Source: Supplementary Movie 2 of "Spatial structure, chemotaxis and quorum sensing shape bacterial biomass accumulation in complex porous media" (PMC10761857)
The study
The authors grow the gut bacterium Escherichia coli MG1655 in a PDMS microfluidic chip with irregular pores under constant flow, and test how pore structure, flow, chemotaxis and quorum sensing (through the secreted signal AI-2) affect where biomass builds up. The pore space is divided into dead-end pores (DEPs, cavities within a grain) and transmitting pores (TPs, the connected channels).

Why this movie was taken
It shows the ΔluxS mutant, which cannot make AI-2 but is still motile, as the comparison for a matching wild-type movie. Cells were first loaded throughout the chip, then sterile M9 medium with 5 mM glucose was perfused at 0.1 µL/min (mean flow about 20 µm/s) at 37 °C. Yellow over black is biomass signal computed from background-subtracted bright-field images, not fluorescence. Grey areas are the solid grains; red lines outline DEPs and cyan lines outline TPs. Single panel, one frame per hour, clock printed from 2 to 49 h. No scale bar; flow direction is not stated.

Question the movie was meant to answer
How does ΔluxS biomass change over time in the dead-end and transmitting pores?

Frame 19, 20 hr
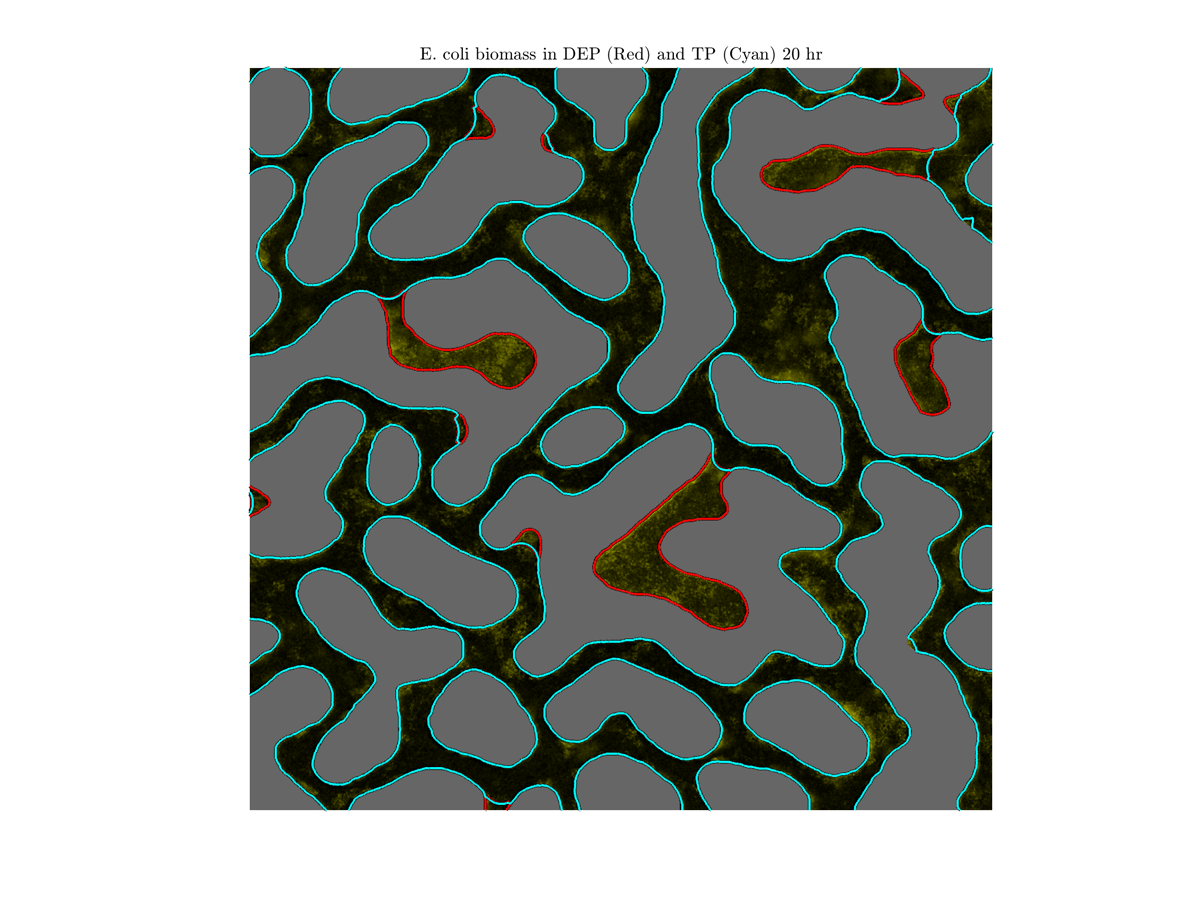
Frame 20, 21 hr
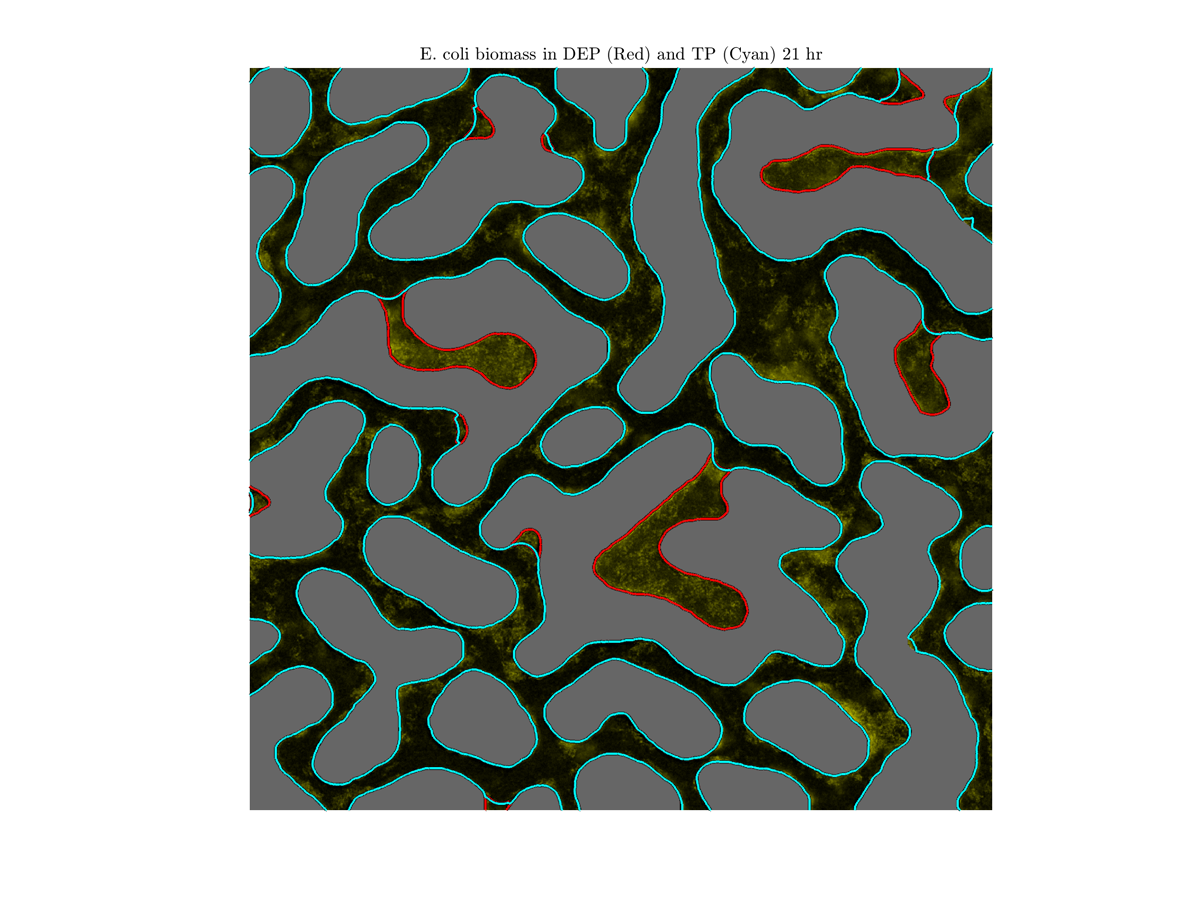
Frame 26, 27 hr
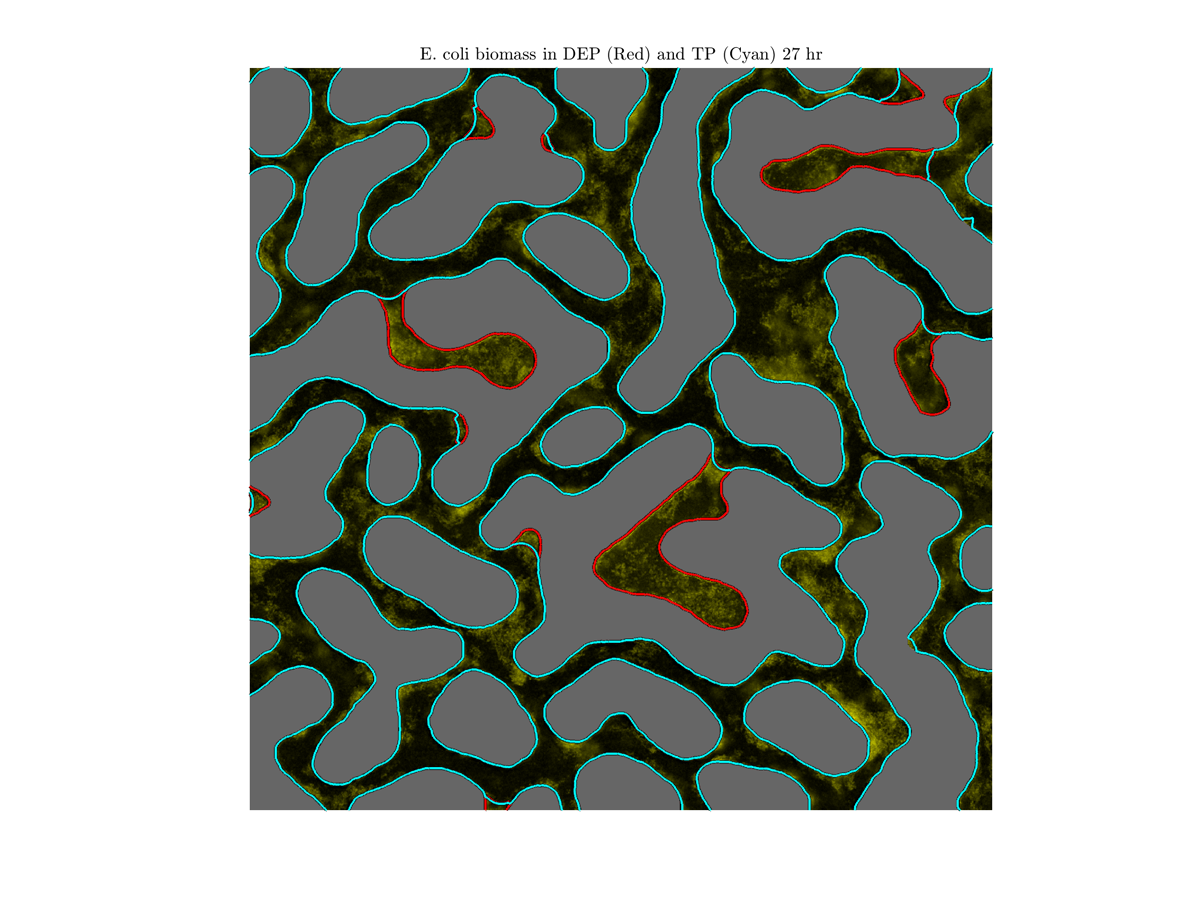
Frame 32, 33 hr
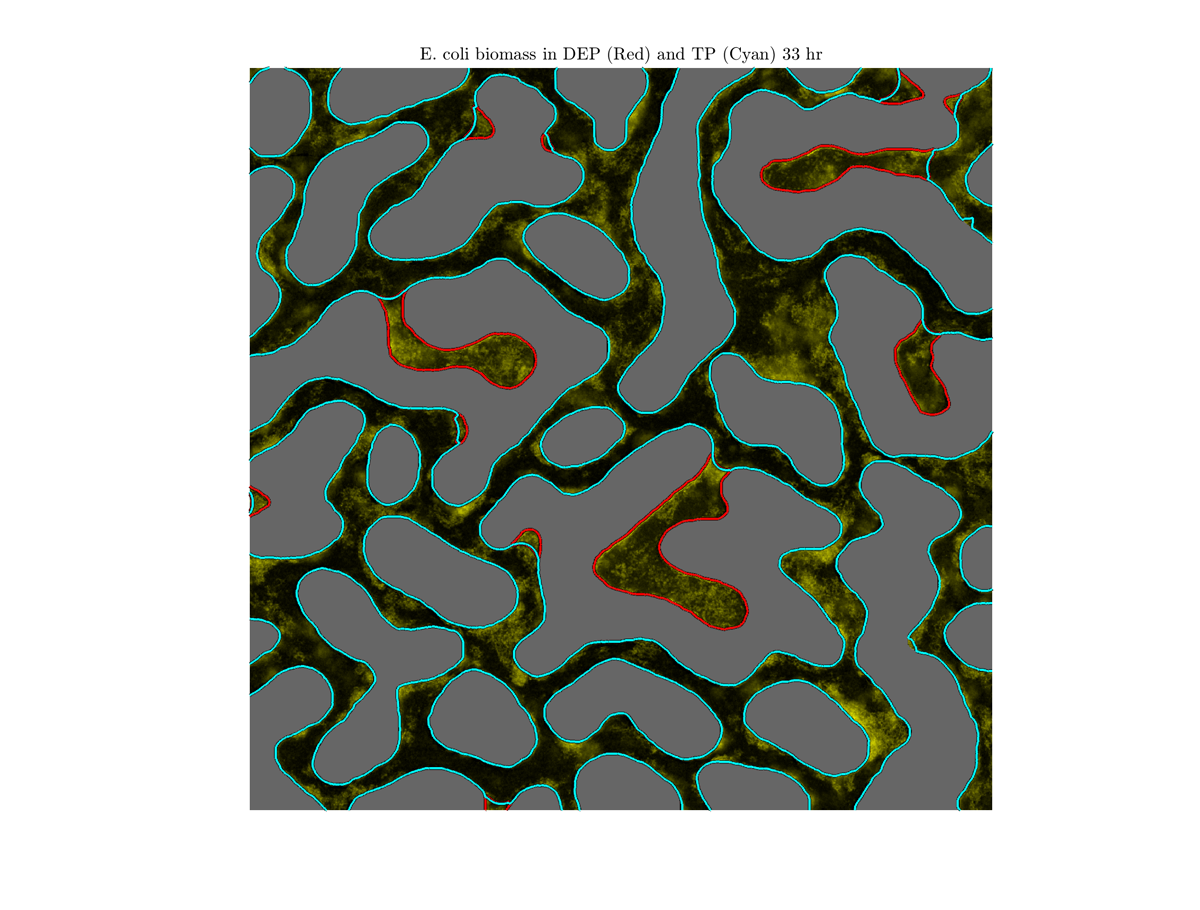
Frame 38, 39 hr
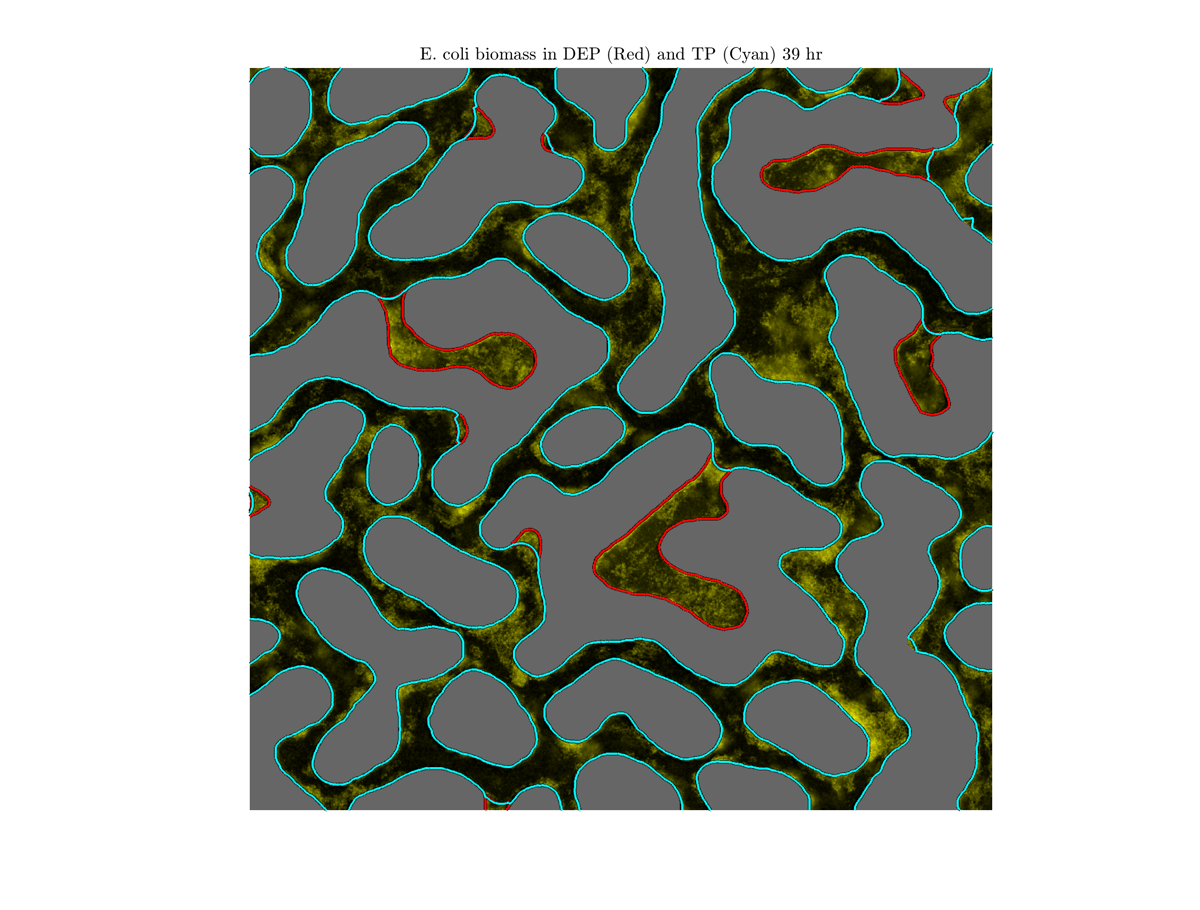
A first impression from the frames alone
ΔluxS cells build an unusually large channel population, so the weak late filling of cavities may be secondary to channel colonisation. Seen: attached clumps grow in the channels from about 19-20 h and keep gaining after the cavities stall. My notes put the cavity-to-channel mean ratio at about 2.2 at 20 h and 1.5 at 49 h, with channels holding most of the total. The matching wild type keeps nearly empty channels and packed cavities. Inference: the phenotype need not be only lost attraction into cavities. Mutant cells may attach more or disperse less in channels, and those clumps could consume glucose or oxygen before it diffuses into the cavities. Alternatively, wild-type cavities may draw cells out of the channels.

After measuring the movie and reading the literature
Signal-less bacteria crowd channels; cavity starvation unproven
E. coli that cannot make the signal AI-2 fill the flowing channels more than normal cells do, but two other mutants that make the signal and cannot steer by it do the same, so the crowding is real while the idea that it starves the cavities is untested and not favoured.

The channels of the ΔluxS chip do fill. From 20 to 49 h channel signal rises from 21 to 45 while the wild-type field reaches 12; the cavity-to-channel ratio falls from 2.17 to 1.53. The clumps stay put: after 22 h the channel pattern correlates at 0.96-0.99 from hour to hour, against 0.59-0.81 in wild type. This is one field per strain; the authors' three chips per strain agree in direction.

What would decide the cause was not done or could not be run here: AI-2 add-back, complementation, an attachment assay, clump removal, and nutrient maps or raised glucose in ΔluxS.

Two parts of the description change. Cavities are flat only at about 22-26 h, channels slow at the same time, and afterwards cavities gain slightly more per area. And ΔluxS cavities exceed their wild-type counterparts in 4 of 4 at 20 h, 2 of 4 at 26 h and 0 of 4 at 38 h. The mutant halts; wild type keeps packing.

Does channel growth cause the halt? Some evidence allows it: the joint slowing, and greater late gain at the mouth in 3 of 4 cavities, both fit limited supply, and glucose limits wild-type channels. Other evidence opposes it: cavity filling shows no relation to channel density nearby (4 cavities), and Δtsr has both denser channels and fuller cavities than ΔluxS. Both luxS+ steering mutants shown, ΔcheA and Δtsr, build dense channels, so loss of AI-2 synthesis is not required for them. Against a pure steering account, ΔluxS has a lower early cavity ratio than either.

Attachment remains possible as a contributor. In single early fields ΔluxS channel coverage is twice wild type at 1 h and three times at 3 h, before clumps; the cavity is doubled at 1 h too, so loading explains it equally well. Recruitment by wild-type cavities is too small for the early gap: under one percentage point at 9 h (arithmetic).

The paper plots the channel excess (about 1.7 against 1.1) and the slowing, though its text says 'comparable'. The movie field exaggerates: ratios of 16 and 1.53 against about 5 and 1.05 chip-wide. A reviewer raised adhesion and it was not measured. The nearest outside paper opened, PMC5056481, finds less static biofilm without AI-2 chemotaxis, the opposite sign.

Conclusion: a true observation, already plotted; the starvation reading is untested and not favoured.

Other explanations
1. Channel clumps starve cavities (first reader's main inference): about 20% as main cause of weak late filling.
For: both compartments slow near 21 h, as a shared glucose or oxygen limit would give; 50 mM glucose raises WT TP from about 1.1 to 4.3 a.u. (Fig. S3); 3 of 4 cavities gain more at the mouth than the end from 20 to 49 h (H +34/-1, L +46/+27, R +25/+17; V reversed, +26/+33), which fits supply-limited depths.
Against: Δtsr has higher TP (about 4) and higher DEP (about 3.7) than ΔluxS; WT at 50 mM has crowded TPs and full DEPs, though extra glucose weakens this test; the cavity beside the densest channel (H, TP 64.5) ends at 61.6 while R beside TP 23.0 ends at 56.3, no evident relation in 4 cavities. The early ΔluxS lead (4 of 4 cavities at 20 h) excludes early starvation only, not later.
2. ΔluxS attaches more or disperses less: about 35% as contributor.
For: pattern freezes after 22 h; TP coverage is kept under flow (5.7% at 3 h, 8.1% at 8 h); slightly lower early ratio than steering mutants. Against: dense TPs in 2 of 2 luxS+ mutants; adhesion not measured.
3. WT cavities draw cells out of channels: about 20% as contributor. Returning WT's extra cavity cells at 9 h to TPs (8% DEP share) adds about 0.8 points to 3.5%, against 9.5% in ΔluxS (arithmetic). Late on, totals are similar between strains, which would allow it.
4. Field choice exaggerates the contrast: about 60% as contributor; does not create it, since Fig. 2c shows the same direction.

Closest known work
Nearest: PMC10761857 (source, opened). Same chips, strains and curves, plus ΔcheA and Δtsr. Left as new: only the untested proposal that channel biomass limits ΔluxS cavities.
- PMC5056481 (opened, passages): AI-2 chemotaxis drives aggregation; Δflu, ΔcheY, ΔlsrB make less static biofilm. Opposite sign to the dense channels here; microtitre plates, no cavities under flow.
- PMC5812939 (opened, passages): ΔluxS and AI-2 chemotaxis in mixed-species biofilm; warns luxS deletion is pleiotropic. No cavity and channel partition.
- PMC6597062, PMC9250523 (abstracts only): porous-network biofilm and dead-end transport.
Four searches, titles and abstracts only, found nothing on channel biomass starving dead-end pores.

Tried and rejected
- Display gain as sole cause: rejected for DEPs (similar units per a.u.), but the TP contrast is larger here than chip-wide.
- Saturation or simple rescaling: ΔluxS saturated fraction at most 7 in a million; 26 to 49 h TP correlation 0.933, slope 1.37, so not a scaled copy, though the high correlation means late gain is mostly on existing sites.
- Local shading: no relation in 4 cavities, underpowered.
- Phase movies: 1 cavity and two hand-placed channel rectangles per film. WT frames 17 and 18 repeat the printed values of 15 and 16, so are probably duplicates; not relied on. Coverage fails above about 14 h when crowded areas turn bright.

